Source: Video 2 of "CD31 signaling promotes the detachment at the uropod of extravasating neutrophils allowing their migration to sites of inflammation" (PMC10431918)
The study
The authors ask what the adhesion receptor CD31 does while neutrophils leave blood vessels and move into inflamed tissue, using mouse peritonitis and skin inflammation models, proteomics and imaging of isolated cells.

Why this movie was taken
It is the comparison movie, without the CD31 agonist peptide, for a companion movie of agonist-treated mice. An anaesthetised Lyz2-GFP mouse received IL-1β in the ear pinna, and the ear was filmed live by two-photon microscopy about 1 h later. Green is GFP in myelomonocytic cells, brightest in neutrophils. Blue is second harmonic signal from collagen fibres. The caption says the field contains a post-capillary venule; the vessel wall is not stained and no label marks it. Single panel, 512 × 512 pixels. The printed clock runs from 0 to about 16.5 min; with about 30 distinct images, this is roughly one every 34 s (calculated). Scale bar 50 µm.

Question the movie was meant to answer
How do neutrophils in and around a post-capillary venule behave about 1 h after IL-1β, in their position, shape and movement relative to the vessel?

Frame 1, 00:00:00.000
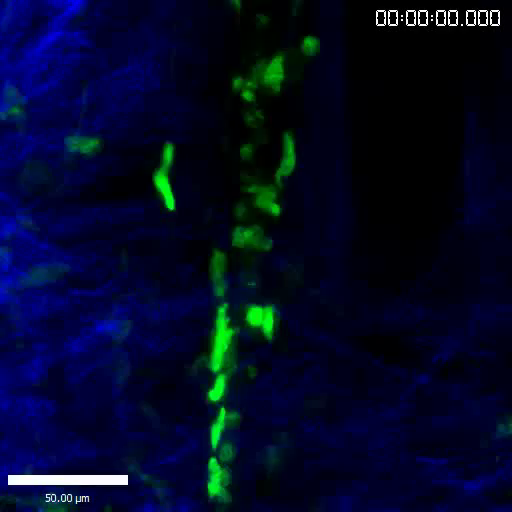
The system is a post-capillary venule in inflamed ear skin, the usual exit site for neutrophils. In other work, IL-1β makes endothelium display selectins, ICAM-1 and chemokines. Passing neutrophils then roll, arrest through β2 integrins, flatten, crawl, and squeeze through the endothelium, then past pericytes and basement membrane into collagen-rich dermis. CD31 sits on neutrophils and at endothelial junctions. With no agonist peptide here, the movie probes how far and how fast neutrophils go through these steps when CD31 is not deliberately engaged.

About 1 h after IL-1β, recruitment is already under way: GFP-bright cells, most likely neutrophils, crowd a collagen-poor corridor roughly 25–35 µm across, probably the venule. Along one side, bright cells lie end to end, stretched parallel to its axis, as expected of cells adhering to or crawling along the wall, or held just beneath the endothelium. Others between the presumed walls are rounder or clustered, perhaps newly arrested. One bright, bent cell about 27 µm long lies some 20 µm outside, so it may already have emigrated. Dimmer cells among the collagen could be resident macrophages, which also express Lyz2. With the wall unstained, inside versus outside is inferred, and one frame cannot show who is moving.

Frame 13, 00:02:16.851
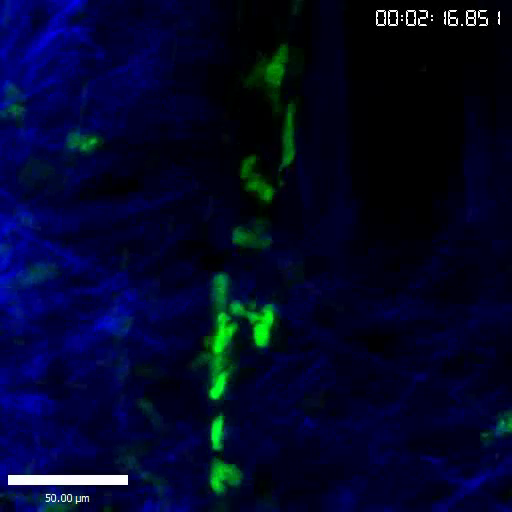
Two populations now separate: cells carried through the vessel and cells holding on. Round cells in the corridor come and go between images about 34 s apart, and at 1:08 one appears as a thin streak, as expected when a cell moves while being scanned. This supports a perfused lumen, so several "perhaps newly arrested" cells were probably flowing or rolling past. The bent cell outside is gone by 0:34, too fast for crawling out of view; rather than an emigrated cell, it was probably a neutrophil squeezed through a neighbouring capillary.

The adherent cells stay and reshape. One along the opposite wall advances its front about 13 µm and trails a thin tail, consistent with integrin-based crawling. A dimmer cell moves roughly 10 µm the other way, to join the lined-up row. The compact bright cluster sends a thin process across toward that row, probably an actin-driven protrusion or a stretched tether. No cell is seen crossing into the collagen.

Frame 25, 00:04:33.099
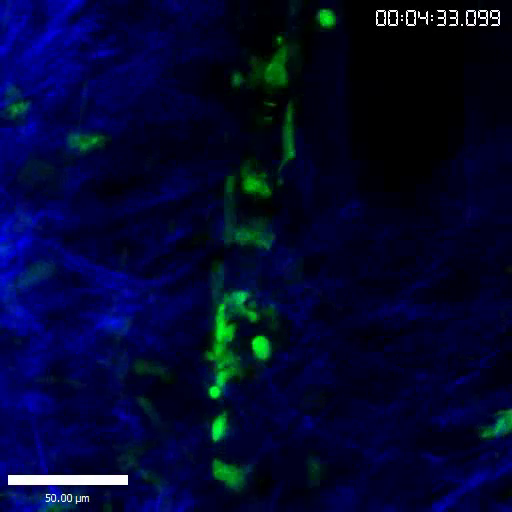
Crawling along the vessel wall is now the clearest behaviour. A dim, narrow cell leaves the lined-up row and glides along the wall's axis, its front advancing about 40 µm in 136 s, roughly 10 µm per image (about 18 µm/min). That steady pace is far slower than rolling or flow, and suggests integrin-dependent crawling. Its weak GFP leaves open a Lyz2-low monocyte, which also patrols vessels, or a neutrophil spread thin.

Other adherent cells hold their place. The crawler on the opposite wall has nearly stalled, its thin tail still attached. The bright cluster resolves: its body rounds up and separates, while the bridging material stays beside the row, so the "process" was probably a neighbouring cell or a tether that gave way. Partway along the row, a cell narrows to a neck with a round bead, perhaps a retracting uropod or squeezing through a gap; two more held cells lie beyond it. Brief spots and streaks still suggest flow, and no exit into collagen is seen.

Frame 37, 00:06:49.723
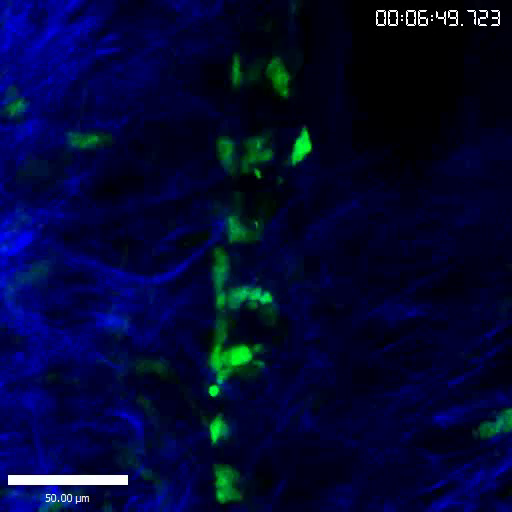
Crawling gives way to stopping and local shape change. The dim crawler advances its front about another 16 µm, then stalls by 5:41 beside other held cells and shortens by nearly half, so it was probably probing for a stopping site. A second narrow cell inches up behind it.

On the opposite wall, the stalled neutrophil draws in its tail and body, leaving a small bright speck where the tail had ended, perhaps a shed membrane fragment. It then brightens into a compact wedge about 5 µm farther outward. Its dim inner part shrinks as the bright outer part grows over about a minute, which fits a body being pulled through the wall. Recoil, a focus shift or a second cell arriving could look the same.

The bright round cell moves about 9–10 µm back against the lined-up row, mostly in the last minute, and elongates. The bead stays put, which argues against a quickly retracting uropod. Brief bright visitors indicate continuing flow. Cells among the collagen barely move, and no clear emigration follows.

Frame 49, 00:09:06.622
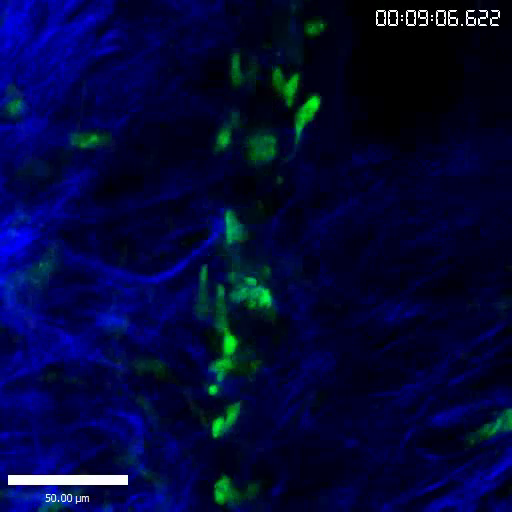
The compact wedge-shaped neutrophil on the opposite wall resumes crawling. It first pushes out a short lobe on its outer side by 7:24, then withdraws it, turns, and by 9:06 has shifted its body about 14 µm along the wall, trailing a thin tail that runs back to near its earlier position. A front led by actin with a rear slow to let go would do this. Crawling beneath the endothelium would fit, but so would crawling on its inner face.

Meanwhile a wave of round cells fills the lumen from 7:24 to 8:32, ending with a bright train where the corridor bends, and is largely gone at 9:06: mostly passing or rolling cells, perhaps during slower flow. One does seem to take hold. A bright cell appears on the opposite wall by 8:32, beside a dimmer held cell, and is still in place at 9:06, which suggests new arrest.

A dim, narrow cell swings out from beside the row and glides along it about 7 µm outside, its front moving roughly 15–20 µm/min, opposite to the earlier dim crawler. It is a candidate for perivascular crawling, unless the row lies within a wider lumen. The bead stays put, and no cell clearly enters the collagen.

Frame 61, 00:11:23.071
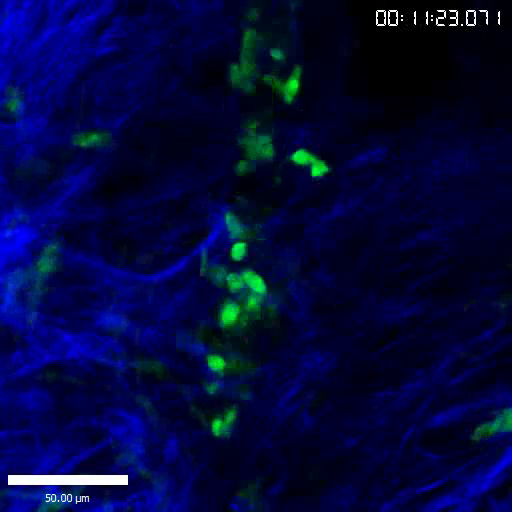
The neutrophil on the opposite wall now gives the strongest hint yet of leaving the venule. By 10:14 its body has moved about 14 µm back along the path of its own thin tail, so the tail probably marked a lasting attachment. The cell then turns outward, pushing a broad lobe toward the collagen, and by 11:23 is a two-lobed body lying across the presumed wall's axis, its front about 15 µm beyond its 10:14 position. Actin-driven extension with the rear following would do this, and the waist could mark a tight gap. But the breach itself is not seen, and it may already have been outside the endothelium. The cell newly held on the same wall keeps its place throughout, so its arrest is firm.

Another wave of round cells fills the lumen at 10:48. Most visitors clear, but several bright cells remain at the central cluster, perhaps newly held. The suspected perivascular crawler glides on and fades. By 11:23 a separate thin strand appears behind it on the same outer line, joined to a dim rounded cell at the row, perhaps a second cell extending outward. The bead dims by more than half without moving as collagen signal rises, so slow depth drift is more likely than detachment.

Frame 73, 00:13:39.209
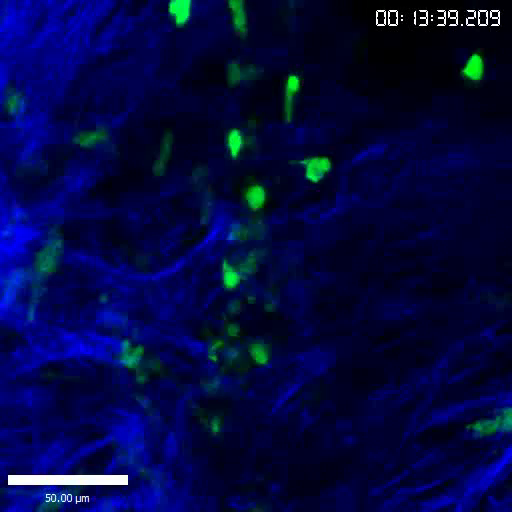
The neutrophil at the opposite wall continues outward and remains the best candidate for exit. It draws its rear lobe into one body by 11:57, then extends pointed processes into the collagen side while a thin tail, up to about 15 µm long, stays behind at the wall. By 13:39 it has rounded up and slipped back several micrometres. An actin-driven front pulling against a rear still anchored by integrins, or caught in a gap, would fit; no crossing is seen. Its neighbour, held on that wall since about 8:32, now sends a narrow front along the axis from 12:31, polarising to crawl.

Most of the central cluster disperses, but one bright cell appears to crawl about 15 µm along the row's side (roughly 6–7 µm/min). Another appears farther along that side and keeps its place for about 68 s, suggesting new arrest. The strand outside the row still has a foot toward the row at 11:57, then glides 20–30 µm along the axis, as a cell that had left the row's line might.

The original row is almost gone by 13:39. Its bead faded in place while collagen brightened, so loss of focus probably explains much of this. An irregular cell farther out shifts about 8 µm away from the venule; its origin is unseen. Elongated cells flickering at one fixed spot suggest a capillary.

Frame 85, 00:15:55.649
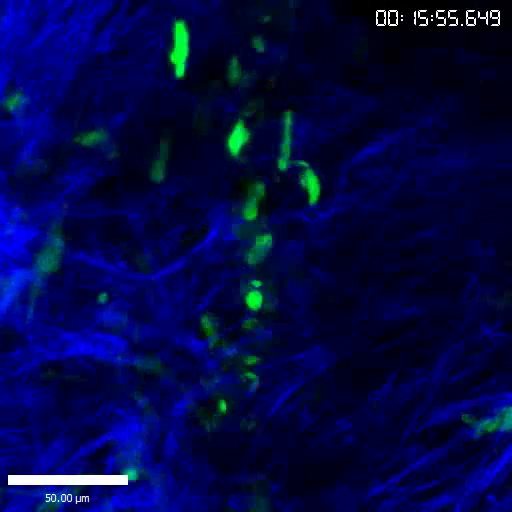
The neutrophil at the opposite wall stops heading straight outward and swings round a fixed point. By 14:47 its body is a crescent lying nearly parallel to the venule, while the tail still ends close to its old position. A thin front lobe reaches out at 15:21 and is withdrawn by 15:55. This fits actin-driven probing by a cell whose rear is held by integrins or trapped in a gap. Perivascular crawling would fit too, but no complete exit is shown.

The neighbour that arrested on this wall at about 8:32 now crawls along the axis, so one cell shows arrest, polarisation and crawling in turn. Its front advances about 20 µm (roughly 9 µm/min) to the tail's anchor point. The rear lags at first, stretching the cell to about 26 µm by 14:47, then follows, as expected when adhesions release late at the back. Reaching the anchor point suggests both cells use the same wall, unless they lie at different depths. A second bright cell enters well outside the row at similar speed, perhaps in a capillary.

The newly arrested cell on the row's side stays and reshapes, supporting firm adhesion. In the lumen one round cell holds for at least 68 s, then is gone at 15:21, while others change between images. The dim cells among the collagen barely move.

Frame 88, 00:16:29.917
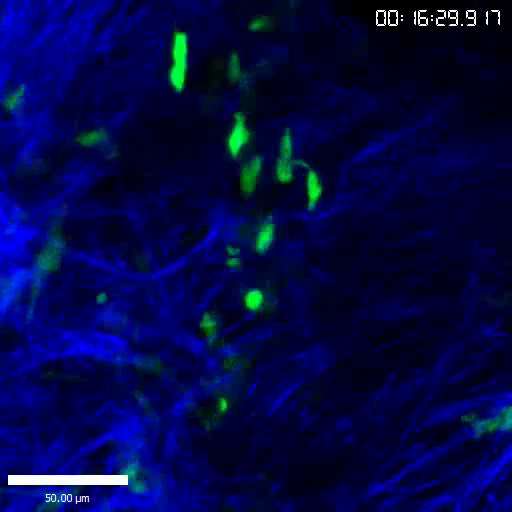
The tethered neutrophil on the opposite wall is still held by its rear as the movie ends. Its body shifts only about 2–3 µm farther along the venule, and its thin tail still ends near the same spot. The narrow crawler glides past that spot, its front advancing about 5 µm (roughly 9 µm/min), without dragging the tail along. The anchor is therefore probably the wall itself, through integrins or a gap gripping the rear, rather than the neighbouring cell. The tethered body lies about 11 µm outside the crawler's line, which favours a body beyond the wall with its rear still in it, though depth is unknown. The crawler's rear catches up and its front broadens, as in normal crawling.

The bright cell well outside the row moves the same way at a similar pace while collagen and held cells stay put, so this is not sideways tissue drift. A dim narrow cell near it vanishes within one image, which favours capillary transit.

The newly arrested cell holds. Some lumen cells still turn over, but one bright round cell has kept its place within about 2 µm since 15:21, as if newly held. Over 16.5 min without agonist, neutrophils flow, arrest, crawl and probe outward; no complete exit is shown. CD31's contribution requires comparison with agonist-treated mice.

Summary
In inflamed skin, neutrophils flow, arrest on venular endothelium, crawl to an exit site and squeeze through. IL-1β drives this in other work by inducing selectins, ICAM-1 and chemokines. At 0:00 recruitment is already under way: GFP-bright cells line the presumed venule wall, stretched along its axis. Round cells come and go between images, with surges at 7:24–8:32 and 10:48, suggesting a perfused lumen. A dim cell crawls along the wall at about 18 µm/min until 4:33, then stalls by 5:41.

One cell on the opposite wall crawls, stalls, reverses and, from 10:14, pushes outward. From 13:39 to 16:29 its body swings round a thin tail that stays near the wall, probably held by integrins or a tight gap. A neighbour shows the earlier steps in one cell: it takes hold by 8:32, stays for over 4 min, sends a narrow front along the wall from about 12:31, then crawls at roughly 9 µm/min. The original row is almost gone by 13:39. Its bead fades in place as the collagen pattern changes and brightens, so slow depth drift probably explains much of the loss, though some cells may have left.

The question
The movie answers partly. About 1 h after IL-1β, most bright cells stay in or along the presumed venule. Flowing cells are round and brief; most adherent cells are elongated or irregular and hold, reshape or crawl along the axis (0:00, 4:33, 9:06, 16:29). One extends outward with a trailing tail (11:23–16:29), fitting incomplete exit or perivascular movement. Dim cells in the collagen barely move, except one irregular cell that shifts about 8 µm near 13:39. No full crossing is shown. Without stained endothelium or depth views, luminal, subendothelial and perivascular positions cannot be separated. CD31's role needs several vessels per group: the agonist companion shows a wider, fuller venule with many GFP cells already in the collagen at its start, so this one pair is not matched.

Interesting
1. The opposite-wall neutrophil keeps its rear attached near one spot while its body changes direction (9:06, 13:39, 16:29). Rear release may limit exit. In other work, neutrophils leaving venules keep active LFA-1 at a stretched trailing edge (PMC6456621), and normal perivascular neutrophils stay attached at the exit site for about 12 min (PMC13694715), so this tether need not be abnormal. I am confident of the persistent tail, not its cause. Labelled endothelium and basement membrane, with z-stacks and antibodies blocking LFA-1, Mac-1 or VLA-3/VLA-6, could distinguish an adhesive anchor from a gap.

2. Crawlers travel both ways along the axis: the early dim cell one way, the late bright cells the other. Two dim cells also use the same line just outside the row in opposite directions (9:06, 12:31), each first seen beside or joined to the row. Adherent cells may follow local chemokine or adhesion cues, or a perivascular track, rather than simply drift with flow. The directions are clear; the cause is a guess. A plasma tracer would give flow direction, labelled pericytes would show the layer, and blocking Mac-1 or CXCR2 would test guidance.

3. Elongated cells appear and vanish at one site outside the row (0:00, 11:57, 13:39, 15:55), and a bright cell later crawls nearly in line with it. A capillary carrying both fast and slow neutrophils is likely, with moderate confidence. Vessel dye or intravenous anti-Ly6G would show whether these cells are still intravascular.

